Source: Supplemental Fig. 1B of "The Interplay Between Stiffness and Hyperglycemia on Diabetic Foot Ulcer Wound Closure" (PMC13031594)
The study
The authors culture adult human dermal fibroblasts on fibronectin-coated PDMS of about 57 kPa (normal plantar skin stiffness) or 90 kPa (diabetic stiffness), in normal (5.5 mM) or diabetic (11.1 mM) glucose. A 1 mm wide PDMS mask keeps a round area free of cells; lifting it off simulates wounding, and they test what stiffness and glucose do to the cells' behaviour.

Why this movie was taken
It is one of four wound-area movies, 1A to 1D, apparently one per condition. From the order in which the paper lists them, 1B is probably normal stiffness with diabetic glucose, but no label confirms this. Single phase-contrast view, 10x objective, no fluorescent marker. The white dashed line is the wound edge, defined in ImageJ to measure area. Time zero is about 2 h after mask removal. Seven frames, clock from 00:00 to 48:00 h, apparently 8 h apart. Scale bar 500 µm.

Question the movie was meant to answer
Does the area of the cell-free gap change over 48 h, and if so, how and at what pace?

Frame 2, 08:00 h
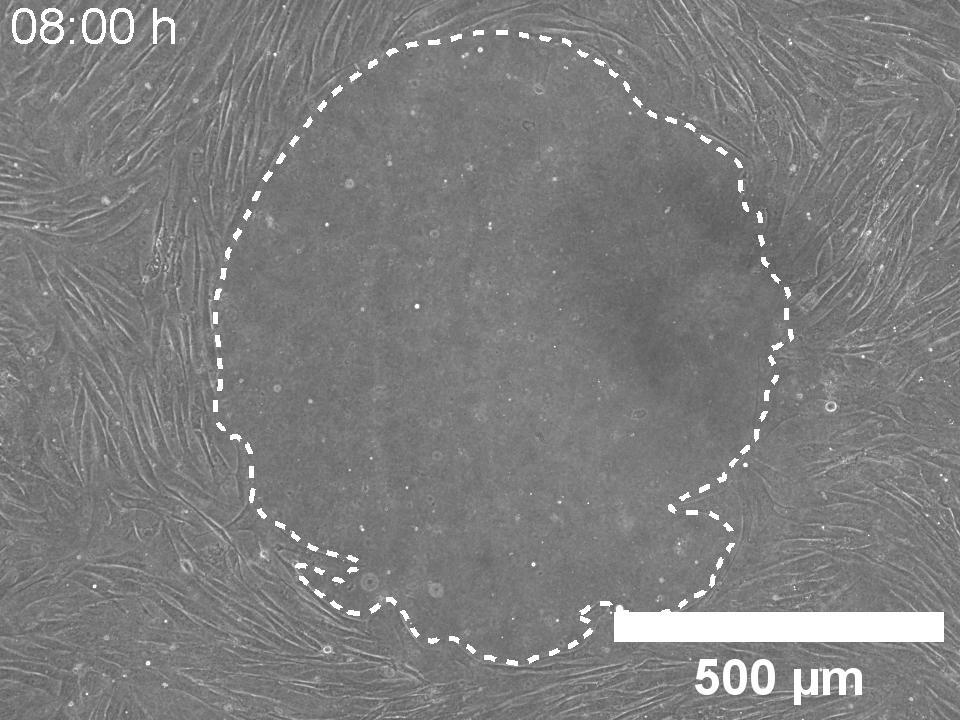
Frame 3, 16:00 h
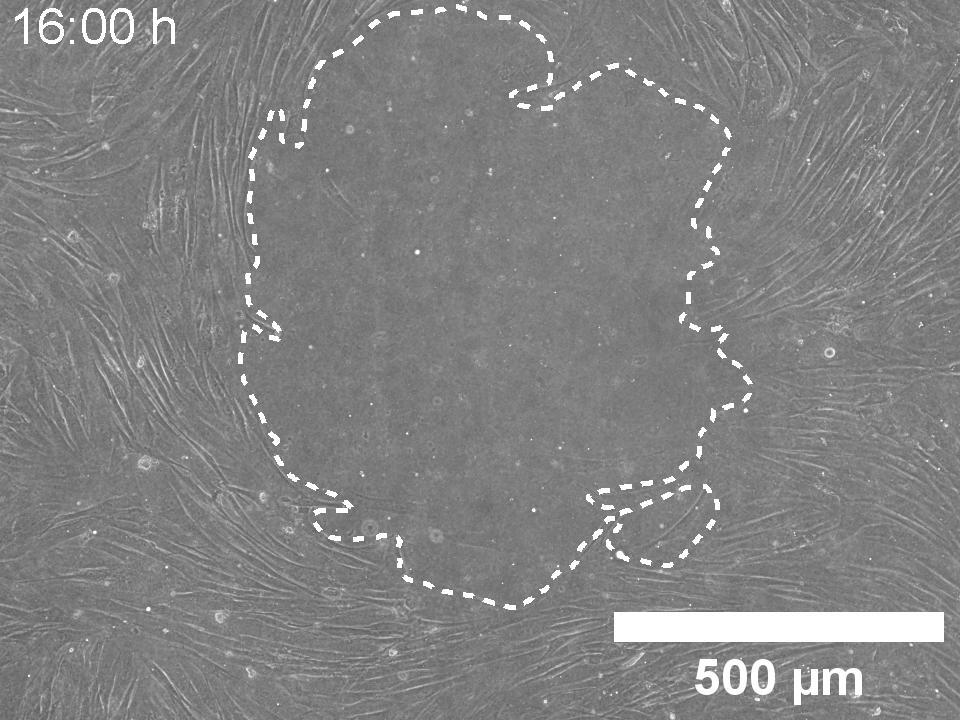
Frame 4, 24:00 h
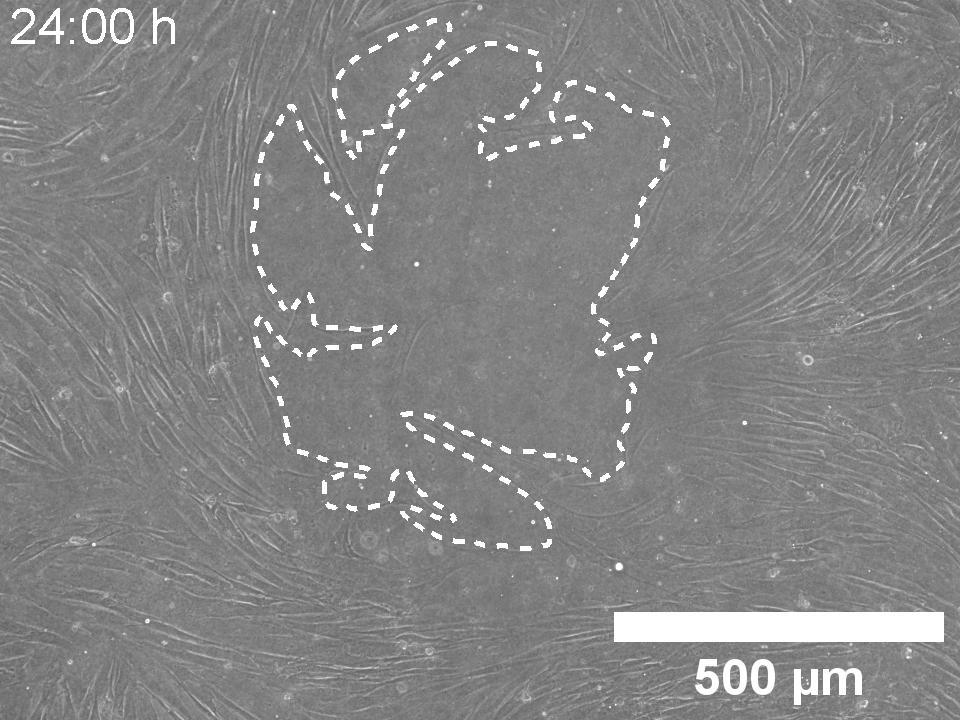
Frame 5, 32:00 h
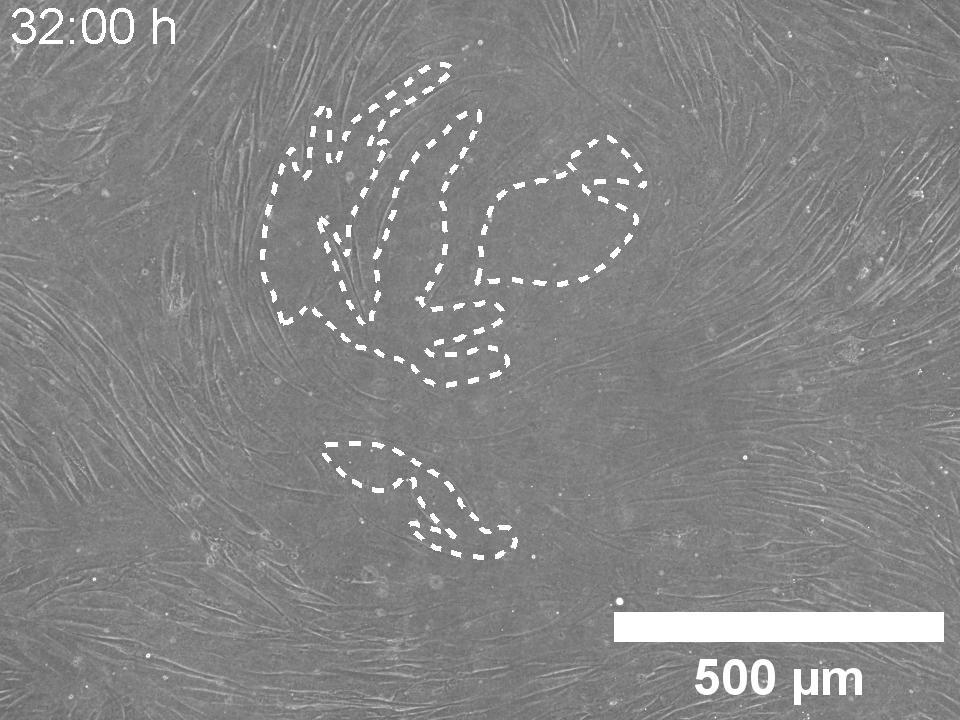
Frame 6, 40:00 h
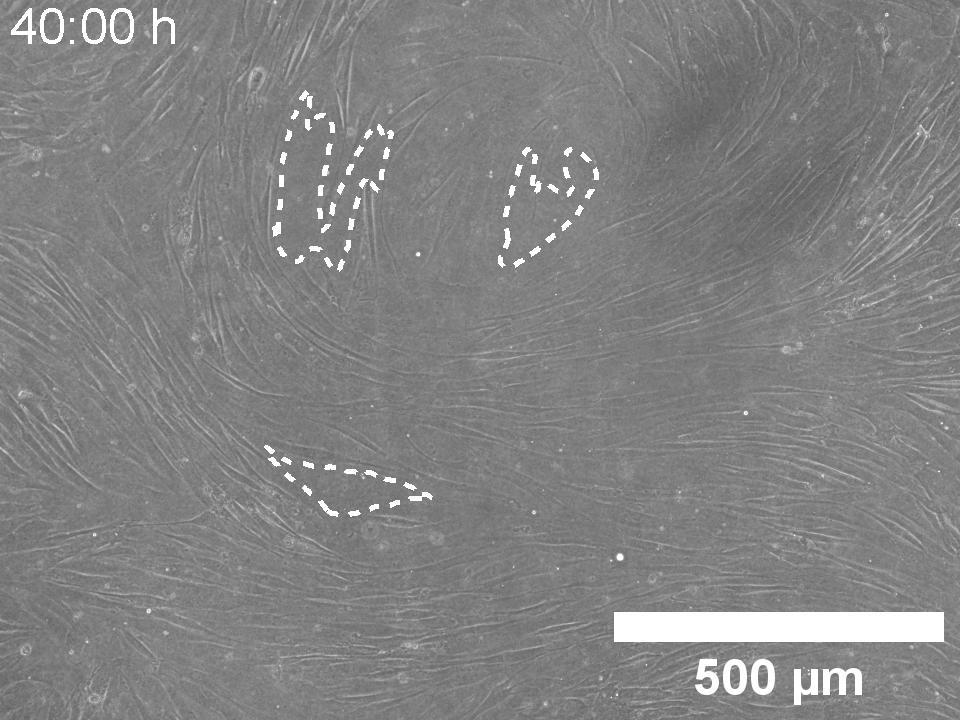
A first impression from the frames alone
The slow flank is filled mainly by streams running alongside it, leaving slits parallel to its cells. Seen: the upper edge-parallel flank gains only about 5-15 µm in 16-24 h and about 15 µm in 24-32 h, while narrow tongues from the upper margin extend alongside it. The remaining pockets at 32:00 and 40:00 h are long slits roughly parallel to that flank. Inference: these fibroblasts crawl along their long axis more readily than sideways, so space next to an edge-parallel band is subdivided by cells gliding past and then filled between them. Hole shape would then record local cell alignment. A local defect in fibronectin or a mask residue could also hold that flank back.

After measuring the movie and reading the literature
Slow wound edge leaves slit-shaped gaps beside it
In one skin-fibroblast wound, one side where cells lie along the edge hardly moved inward for a day while cells from elsewhere covered most of the space, and two of the last gaps were slits beside that side; the cause is untested and the other wounds did not show it clearly.

The decisive tests, following nuclei in this well and staining fibronectin along the slow edge, cannot be done here. Frames are 8 h apart and the tracked-nuclei movie of the same condition could not be matched to this well. The general rule that edge-parallel margins advance less was tested and is not supported: significantly negative in 3 of 14 intervals over four movies. What follows concerns one flank in one well.

The field first had to be aligned. It jumps vertically by up to 54 px (about 82 µm) with almost no sideways shift. The slow flank is nearly vertical, so its inward movement survives; unregistered row comparison does not.

After alignment the slow flank is real. It gained about 0-9 µm from 16 to 24 h, 9-18 µm from 24 to 32 h and 17-26 µm from 32 to 40 h, while the right side gained 125-185 µm per 8 h. Some upper sectors were also slow for an interval. Flank cells lay within 1-20° of the edge as an ordered band. The fast right margin was also nearly parallel, though weakly ordered, by 24-32 h, which speaks against angle alone as the cause.

Tongues from the upper margin passed alongside the flank. At 40 h, 2 of 5 segmented pockets were slits along the flank's cells. At 32 h the flank pocket was a merged U-shape that did not align with its cells by measurement.

Elongated pockets in 1B lay within 30° of nearby cells in 6 of 7, but they are not independent, 3 have weak orientation signal, and cells bordering a hole outline it. In the other three phase movies 11 pockets showed no significant alignment (36-40°), with poorer outlines.

Most of the width in front of the flank was covered by cells from elsewhere: at one row the flank gained only 46 µm of more than 470 µm. Whether the last slit was filled from beside is mixed. Between 32 and 40 h the flank's sideways advance exceeded the opposite rim's at 3 of 6 rows, and the opposite side contributed more at the other 3.

The source material I opened reports area, tracks and actin alignment within cells, not edge-by-edge advance or hole shape; Fig. 2 was not opened. The nearest known result opened is tangential fibroblast migration along a wound edge in 3D (PMC4799373). I judge this a real local event of a known kind; alignment as its main cause is inferred at about 0.45.

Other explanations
1. Local substrate effect (patchy fibronectin, mask residue), about 0.2. For: no fibronectin stain, single well. Against: the flank moved about 21-54 µm in the first 8 h and sped up again at 32-40 h. Untested.
2. Crowding or collision with arriving tongues, about 0.15. For: the paper describes collision guidance. Against: at 16-24 h about 135-165 µm of free space remained in front of the flank at rows 250-290.
3. Fewer or slower cells on that side, regardless of angle, about 0.2. For: fast right margin is itself nearly parallel (7-15°) at 24-32 h. No nuclei for this well; untested.
4. Drift or outline artefact. Unlikely for the flank: drift is vertical, the flank near vertical, and cell edges agree with dashes by eye. It does corrupt unregistered tracing.
5. Geometry alone explains some or all of the pocket-cell alignment, since spindle cells border the hole. Not separated here.

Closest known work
PMC4799373 (opened by passages) is nearest: in 3D collagen microtissues fibroblasts align along the wound edge and migrate tangentially, then fill the gap over fibronectin. Same: edge-parallel fibroblasts beside a gap. Different: 3D, contractile, gap keeps its elliptical shape, and the authors say 2D closure appears to differ. Left as new: only that, in one 2D wound, one edge-parallel side stalled and 2 late gaps beside it were slits.
PMC13031594 (source, opened in part): same wells, area and tracks only.
Abstracts only, not opened: PMC10372565 (fibroblasts on ridges), PMC9120158 (endothelial streams on grooves), PMC5218412 (nanofibre orientation and fibroblast closure), PMC12527913 (epithelial edge curvature).

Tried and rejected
Unregistered front measurement, because of vertical jumps. Early outline fills failed and were replaced; 1A and 1D remain incomplete, 1D pockets fragmented. Structure tensor returned 30.0° on a 30° pattern.
Results against the idea: pocket alignment not significant in the other three movies. Front rule by nearest distance in 1B: rho -0.33, +0.09, -0.25, -0.10, +0.30, the last reversed at p=0.05. By inward normal in 1B: -0.48, +0.08, -0.33, -0.07, +0.17; 1A -0.35, -0.23; 1C +0.08, -0.32, -0.14, -0.10; 1D +0.05, -0.04, -0.14; parallel edges advanced further than oblique ones in 1B at 32-40 h (190 against 86 µm).
Matching 2B nuclei to 1B: first attempt returned nothing; second gave 0.172 for 1B against 0.166 for 1D, 0.195 for 1A and 0.026 for 1C, the last with few nuclei expected, so no match. Seven searches found no report of pocket shape recording alignment.

